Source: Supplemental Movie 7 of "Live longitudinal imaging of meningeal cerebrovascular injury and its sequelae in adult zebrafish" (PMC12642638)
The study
The authors use a brief pulse from an ultrasonic dental scaler (standard setting 1 s, 6.4 W, 3 g of pressure) on the head of anaesthetised adult zebrafish to injure meningeal blood vessels, then image vessels and immune cells in the living fish through its translucent skull. The tip is placed over the confluence of sinuses (COS).

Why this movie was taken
It is a first test of whether immune cells can be followed live in this model. The fish is an intubated adult Tg(lyz:DsRed2)nz50 (printed "nc50" in the frames); neutrophils are magenta. Vessels are not described as labelled. Left: a drawing of the dorsal brain with the superior sagittal sinus (SSS), COS and transverse sinus (TOS); the orange box marks the imaged area. Right: transcranial confocal time-lapse of the dura, starting immediately after injury, with a printed clock from 0 to 12 h. Frame interval not stated. Scale bar 100 µm. Coloured text and arrows are author annotations.

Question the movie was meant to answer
How do the number, position and movement of neutrophils in the dura behave over the 12 hours after injury?

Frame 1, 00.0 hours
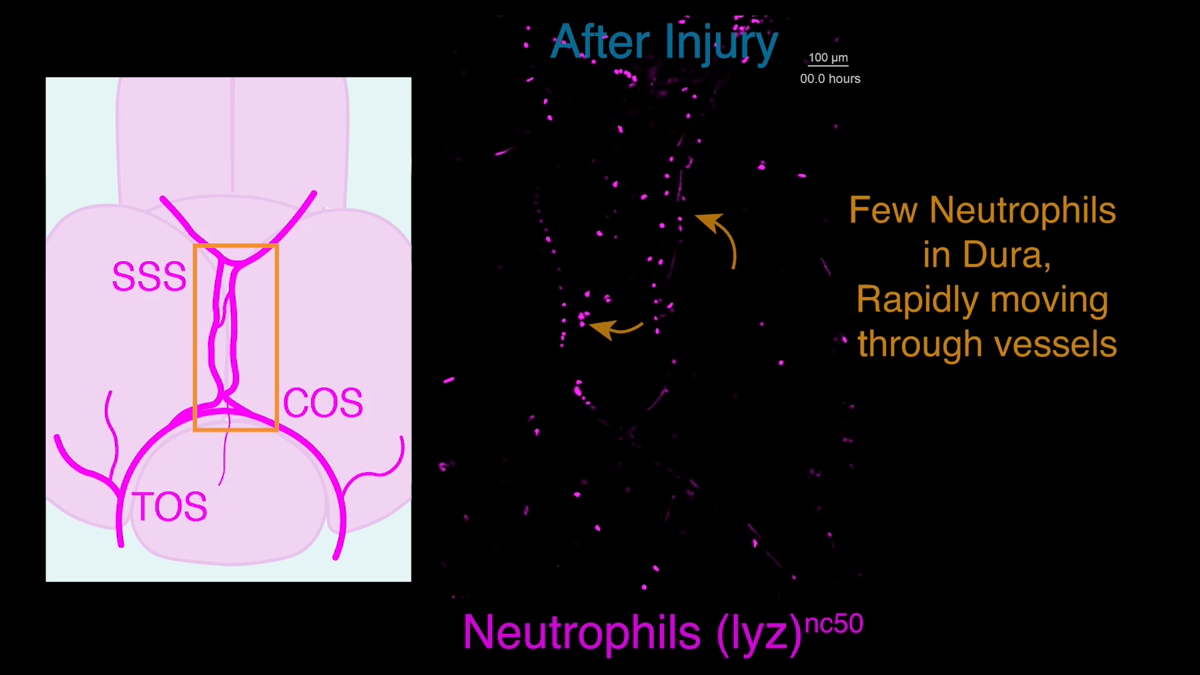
Neutrophils are the body's first cellular responders to damage, and here they are followed in the dura, the outer meningeal layer beneath the skull. The superior sagittal sinus runs along the midline as paired channels that meet the transverse sinuses at the confluence, where the ultrasonic tip was placed. Neutrophils normally circulate in blood, with some patrolling tissue. From other injuries, damaged cells and leaked blood are known to release signals that make endothelium adhesive, so that neutrophils roll, arrest, crawl out and migrate toward the wound. The lyz:DsRed2 reporter marks neutrophils, so the movie asks whether and when this happens here.

Immediately after injury, neutrophils appear to be mostly in transit rather than gathered at the wound. Many lie in single-file rows that trace the two sinus channels, although the vessels are unlabelled, and some are drawn into thin streaks, as expected for cells carried by blood during a scan. One fast cell caught repeatedly could also make a row, so spots there may overcount cells. Scattered rounded cells between and beside the channels may be dural residents or slow cells in smaller vessels. Only a small cluster sits near the confluence, with no dense accumulation yet. With no pre-injury frame, a baseline cannot be judged.

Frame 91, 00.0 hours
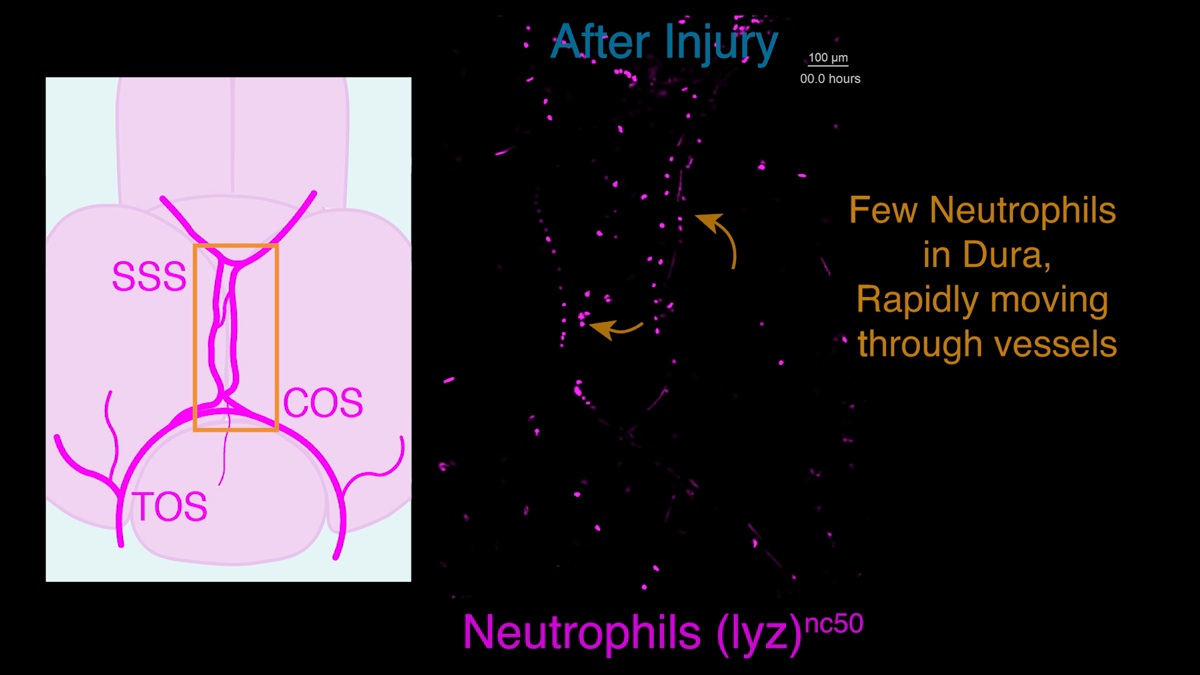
No biological time passes here: the clock stays at 0.0 hours, and every neutrophil, including the thin streaks in the sinus channels, keeps exactly the same position and shape. Cells carried by blood could not do that between scans, so this is one scan held on screen, and the stillness should not be read as neutrophils arresting on the vessel wall.

The authors' label says that few neutrophils are in the dura and that they move rapidly through vessels. The single-file rows and streaks fit that reading, but one scan cannot give speed or direction, or separate flowing cells from those already adhering. The left arrow points to a small group beside the sinus row rather than in it. Those cells could be in a side branch or already in tissue, and only whether they stay or vanish in later scans will help decide.

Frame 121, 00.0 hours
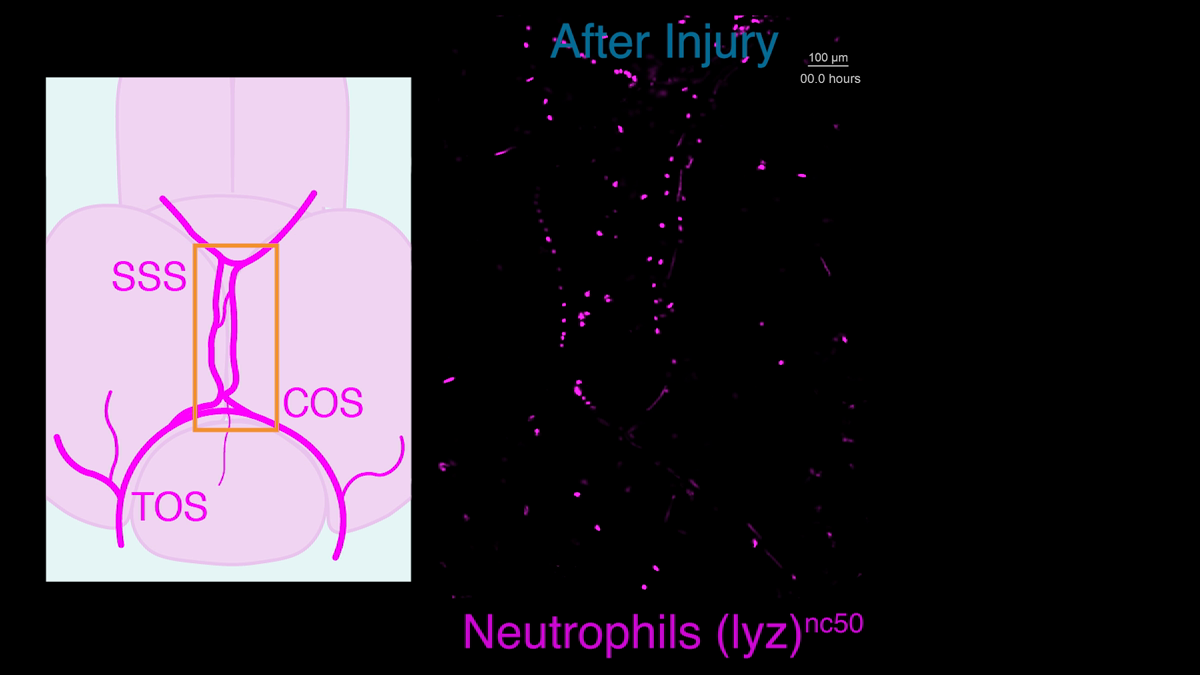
The neutrophils show no response in this interval. It is still the same scan at 0.0 hours, with each cell and streak in place while the authors' label fades, so the movie does not yet show whether any cell is flowing, rolling or arrested.

This scan is therefore the starting point for judging recruitment: neutrophils lie in loose rows along the two sinus channels, others are scattered thinly through the dura, and a small cluster sits near the confluence. If the injury makes the endothelium adhesive, some cells should stay put from one scan to the next and numbers should build up near the damaged vessels. If the cells are only passing through, their positions should be different in each scan.

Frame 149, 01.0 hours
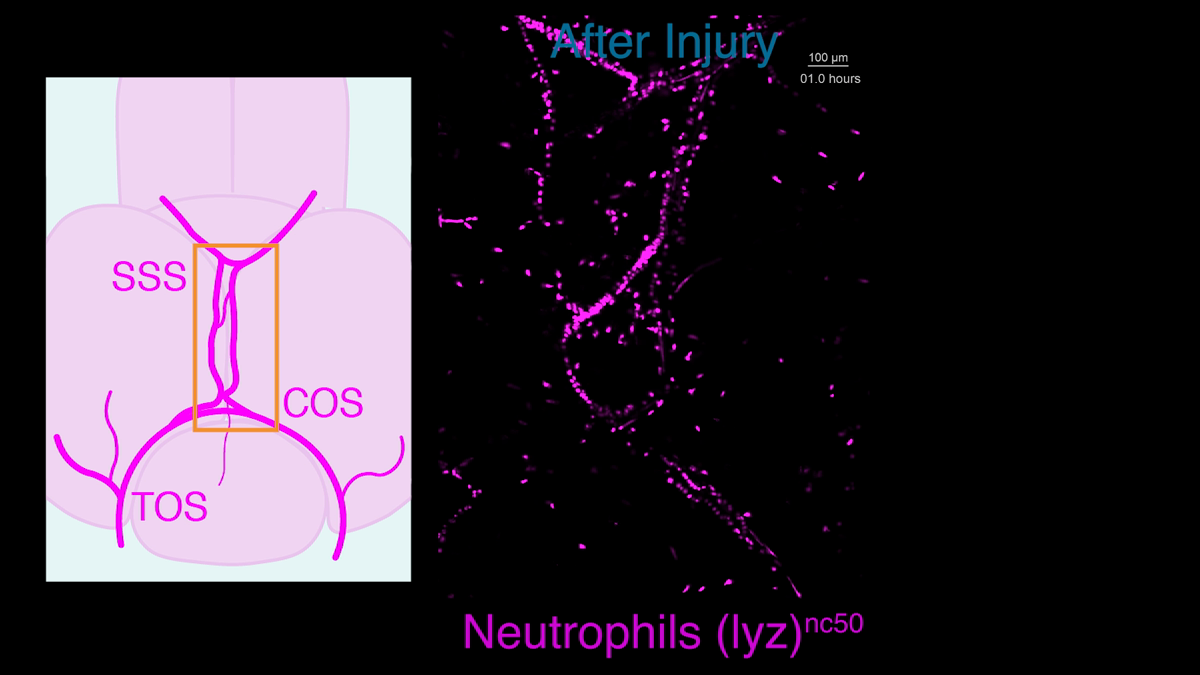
Neutrophils now reach the dura in far greater numbers, with distinct spots rising from about 120 to about 300, but mostly still within vessels, so this looks like early intravascular recruitment rather than mass entry into tissue. By 0.2 hours their rows thicken along one sinus channel and run on through a side branch; by 0.3 an anterior branch is densely lined, and by 0.5 so are the curve toward the confluence and one transverse sinus.

A diagonal path joining the two sinus channels, probably the connecting vessel in the drawing, is packed at 0.5 hours, thins at 0.7 and 0.8, then packs again by 1.0. Its neutrophils are therefore not all firmly arrested; intermittent flow or rolling cells released in waves would fit. Cells persist where it meets the curve, a likely site of slowing or adhesion. The small group seen there at the start may have been in this vessel.

Mobilisation from blood-forming tissue, shown in wounded zebrafish larvae (PMC5470028), could supply the extra cells, but slower flow could also exaggerate the rise by letting one cell be scanned repeatedly. Scattered cells outside the rows increase only modestly.

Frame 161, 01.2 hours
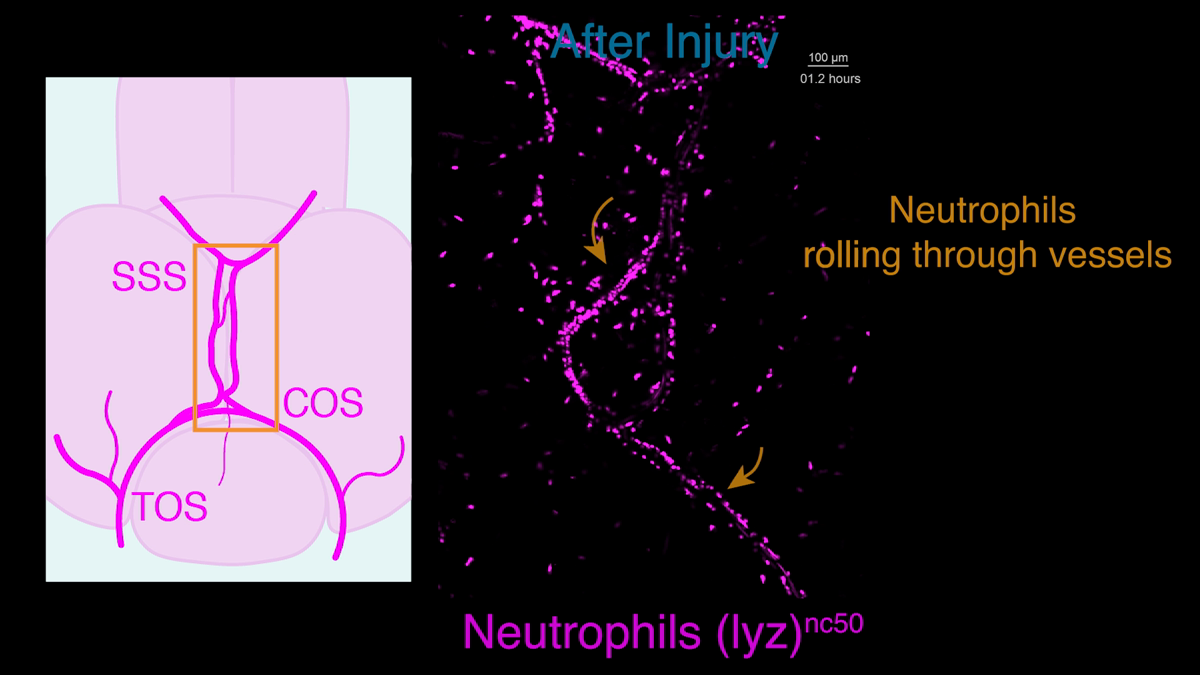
Neutrophils are now probably moving slowly along the vessel wall instead of being swept past in the blood. Between 1.0 and 1.2 hours, the packed diagonal path loosens into separate rounded cells, while the curve toward the confluence fills and the row becomes nearly continuous into the transverse sinus. This redistribution supports the earlier view that the packed cells were not all firmly arrested. The authors' arrows mark these stretches as rolling.

In other inflamed vessels, rolling depends on endothelial selectins that bind neutrophils briefly and release them. Here, rounded cells, in places forming two parallel rows as if along opposite walls, fit that reading. However, the scan is then held at 1.2 hours, so no single cell can be followed and slow flow without adhesion remains possible.

Scattered neutrophils are also more numerous around the diagonal path and between the channels. Some may have left the vessels, but without a vessel label they could be in small branches.

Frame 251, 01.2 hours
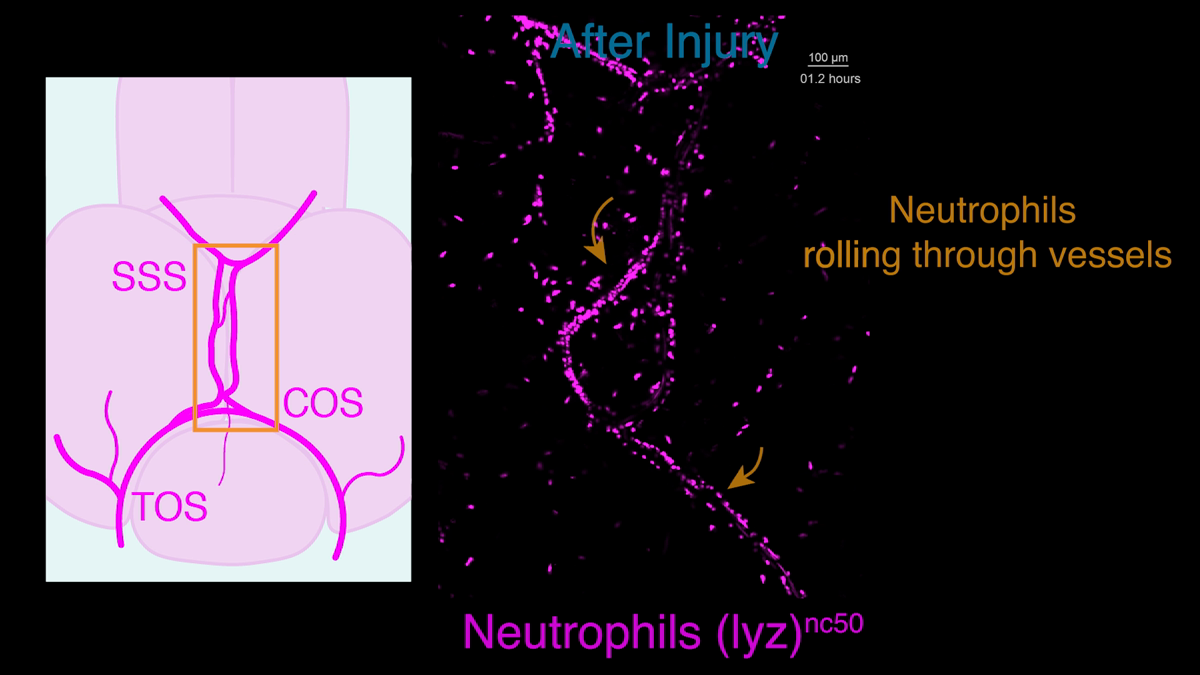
The neutrophils do nothing new here: the clock stays at 1.2 hours and every cell keeps its place, so this is the same scan held for the label and the stillness is not arrest.

The held scan does show that neutrophils are not behaving alike in all the vessels. Along the diagonal path, the curve toward the confluence and the transverse sinus they are bright, rounded and closely spaced, as expected for cells slowed at the wall. In the anterior part of the opposite sinus channel they are fainter and partly drawn out, which could mean faster flow and less wall contact at this moment. That stretch was lined with bright, rounded cells from 0.7 to 1.0 hours, so neither a deeper vessel nor lasting low adhesion explains it well; a passing lull in slowed cells does. If rolling is leading to arrest and exit, later scans should show cells keeping their positions along the packed stretches, then more cells beside them as the rows thin. If the rows empty without that, the cells were mostly passing through.

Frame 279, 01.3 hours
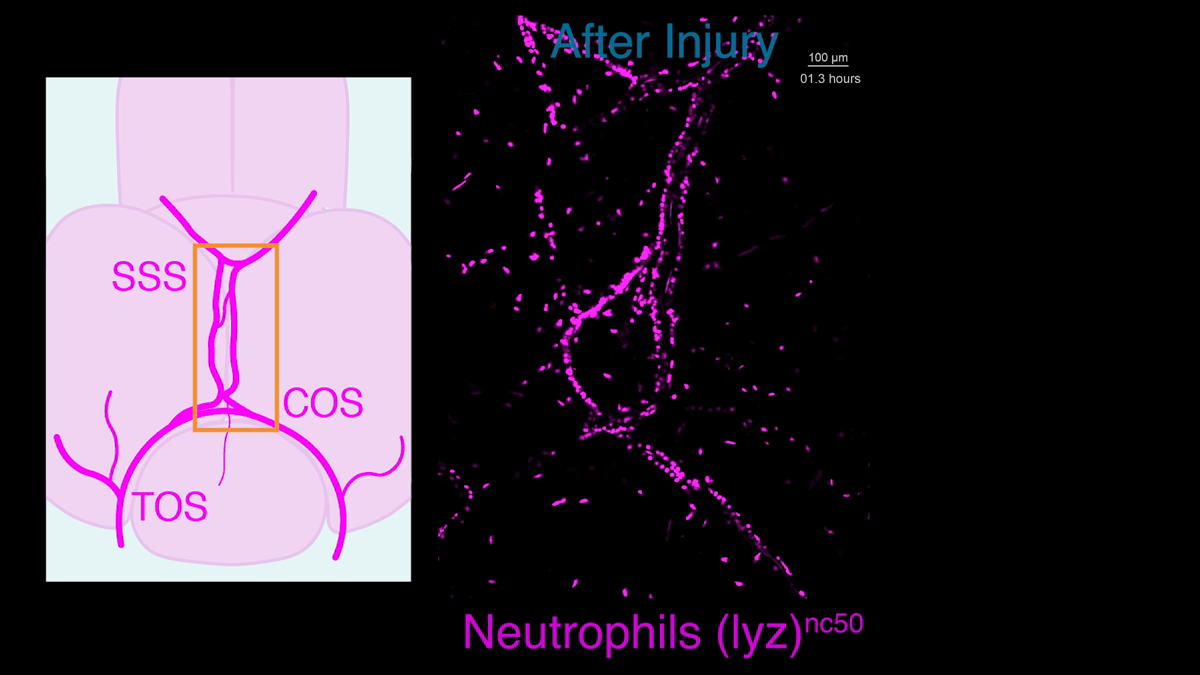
Slow, wall-associated neutrophils return to the anterior part of the opposite sinus channel, so the lull there at 1.2 hours was brief and this channel, too, engages the cells intermittently. In the one new scan, at 1.3 hours, its faint, drawn-out signal is replaced by long parallel rows of bright, rounded cells, as expected for cells slowed along both walls. Similar cells lined it up to 1.0 hours, so this is a refilling rather than a first spread into a new vessel.

Elsewhere the rows rearrange rather than simply grow: neutrophils still pack the diagonal path, a gap opens just past the confluence, and the far transverse sinus thins. This favours rolling or intermittent flow over firm arrest, but the ten-minute gap between scans prevents following single cells or their direction.

Scattered neutrophils also appear farther out, including lateral to the confluence. Some lie in short lines or streaks, so they are probably in small vessels; exit into tissue is not yet shown.

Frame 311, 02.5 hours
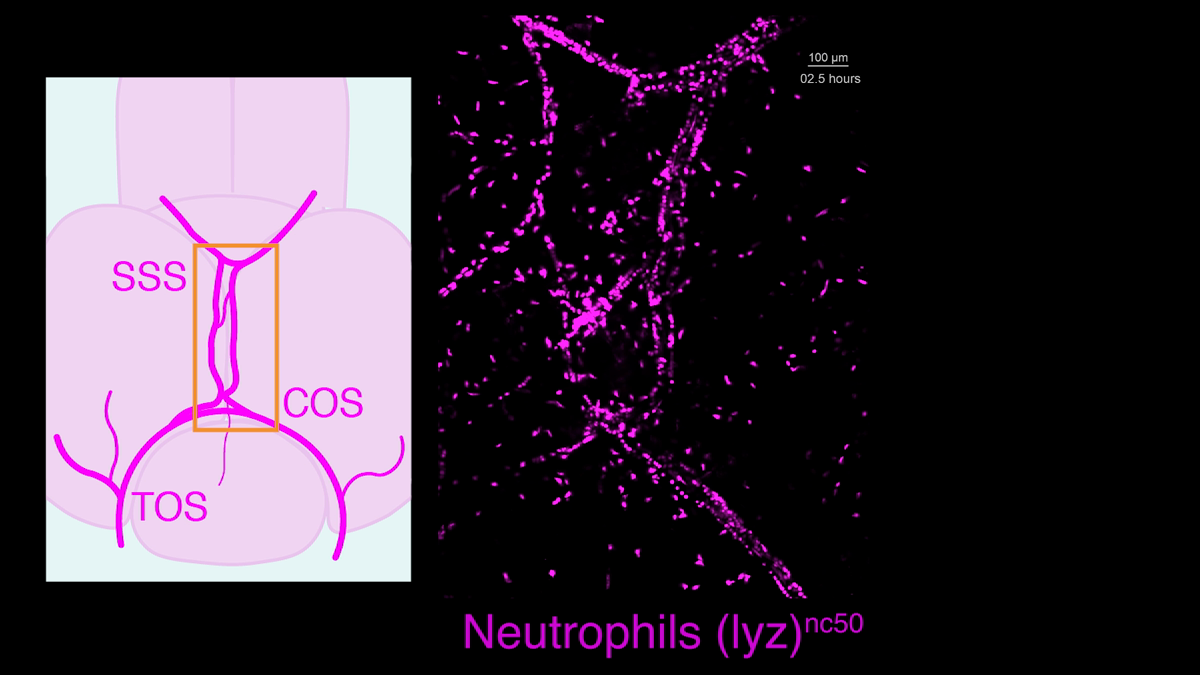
Neutrophils are now gathering repeatedly at one site, suggesting a shift from passing along vessels to being retained and probably starting to leave them. The diagonal path is packed at 1.3 and 1.5 hours and still lined at 1.7; from about 1.8 a clump forms where it meets the curving channel. The clump loosens at 2.3 hours and gathers again by 2.5 as an irregular mass wider than the original row, while rows in the adjoining curve fill and empty. Brief arrest at damaged endothelium, cells jamming at a branch point, or the start of swarming toward a leak could each explain it. In larval zebrafish wounds, clustering neutrophils make leukotriene B4, which draws in more (PMC7372224); that is untested here.

Scattered neutrophils also multiply around the clump, lateral to it and behind the confluence, many no longer in lines. This strengthens the case for exit into tissue, though unlabelled small vessels remain possible. Recruitment meanwhile continues: rows fill the transverse sinus and anterior branches, the anterior row on the clump's side sends cells into a lateral branch from about 2.2 hours, and a looser group forms near the confluence by 2.5.

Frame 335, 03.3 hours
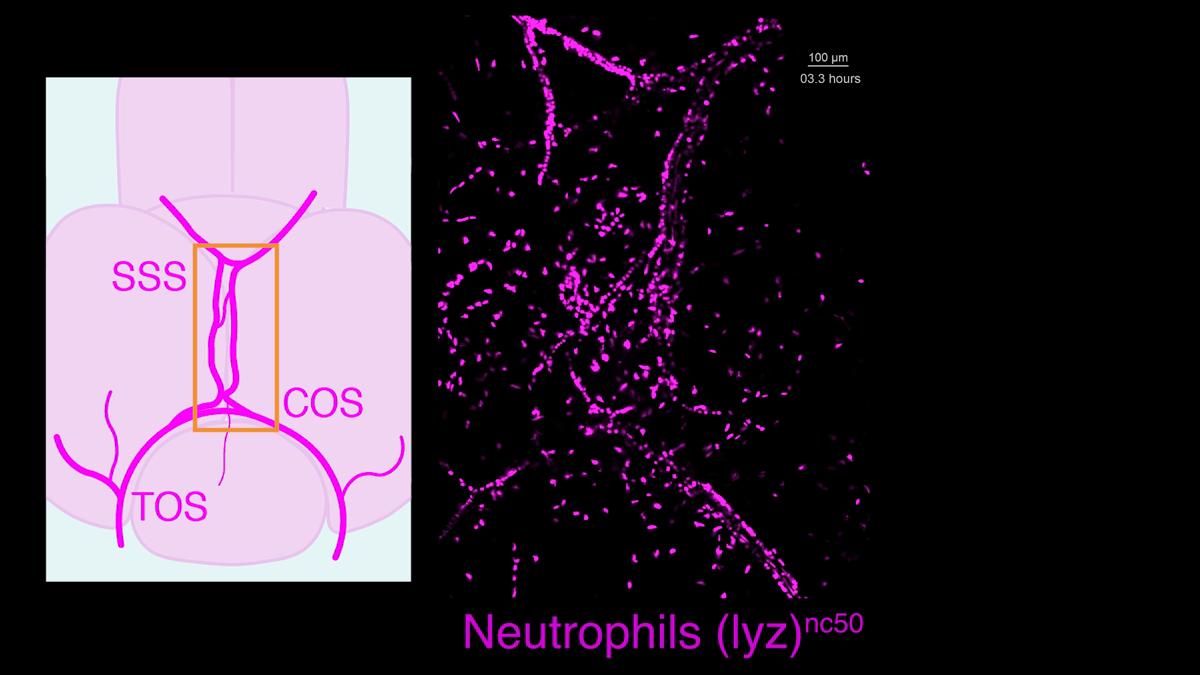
Neutrophils now appear to be leaving the vessels in numbers and spreading through the dura, while others still arrive by blood. Scattered cells, many irregular or elongated and not in lines, thicken around the junction of the diagonal path, between the channels, behind the confluence and lateral to the channels on that side, but stay sparse beyond the opposite channel. This one-sidedness suggests local exit and crawling, though no single crossing can be followed.

The clump at the junction is less stable than I implied: it gives way at 2.7 hours to a filled row running through the curve to the confluence, tightens again at 3.0, then loosens into a broad patch by 3.3. A solid clot holding the cells now seems less likely than repeated arrival, brief retention and dispersal.

The anterior row on the clump's side is packed but ends short of the junction at 3.2 and 3.3 hours. It ends near a fork where, at 2.8, its cells ran into the lateral branch, and it also stopped short at 0.2 and 0.5 hours. Blood turning aside at the fork, or a vessel dipping out of view beyond it, could therefore explain the gap as well as slowed flow. The transverse sinus stays lined with neutrophils, so intravascular recruitment continues.

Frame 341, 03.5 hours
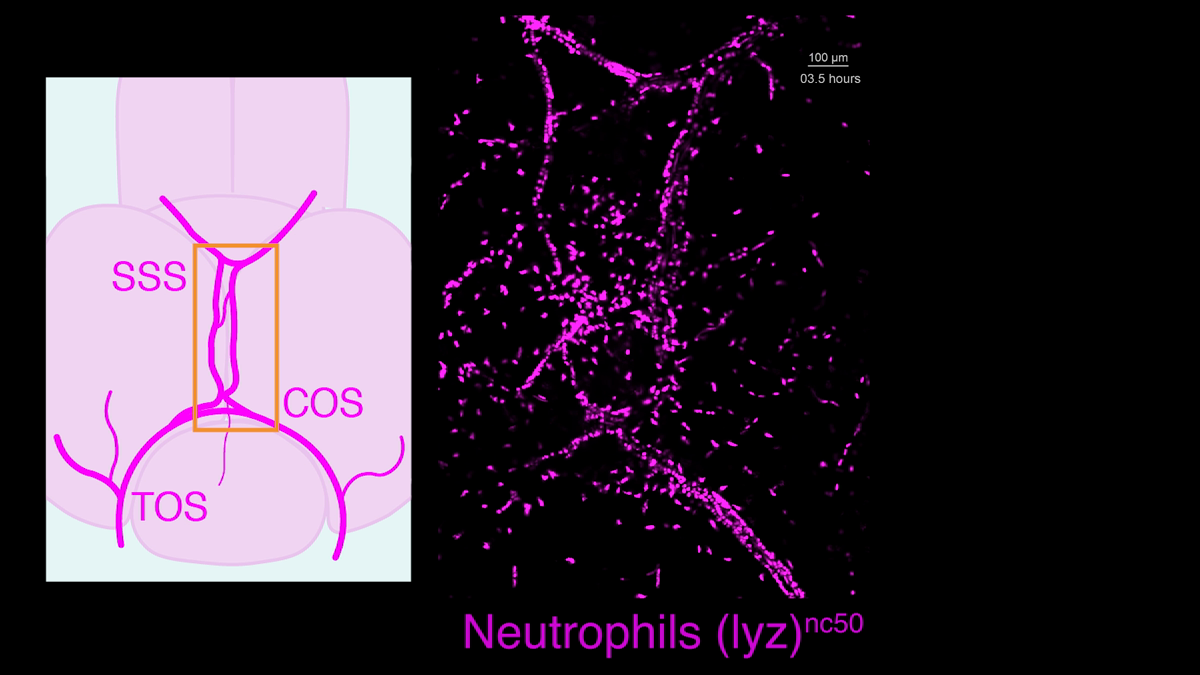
Neutrophils are still being delivered and slowed inside the vessels while a population outside the main rows persists, so recruitment and probable exit overlap. The anterior row on the clump's side, which had stopped short, now continues in thin single file to the junction, while separate cells still lie along its lateral branch. The vessel beyond the fork is therefore open and carries cells at times, so a lasting block there is unlikely.

At the junction, the broad patch has partly tightened into a wedge that tapers into a packed side branch, while the diagonal path's own row is no longer distinct. Neutrophils probably pile up where these vessels meet, then redistribute as flow shifts. Denser rows also fill the transverse sinus, perhaps several cells rolling or held across its width.

Irregular neutrophils remain crowded between the channels anterior to the junction, consistent with local exit. Beyond the opposite channel they are now more numerous, weakening the one-sided pattern, but many lie in short lines or arcs suggesting small vessels, and a focus shift could contribute.

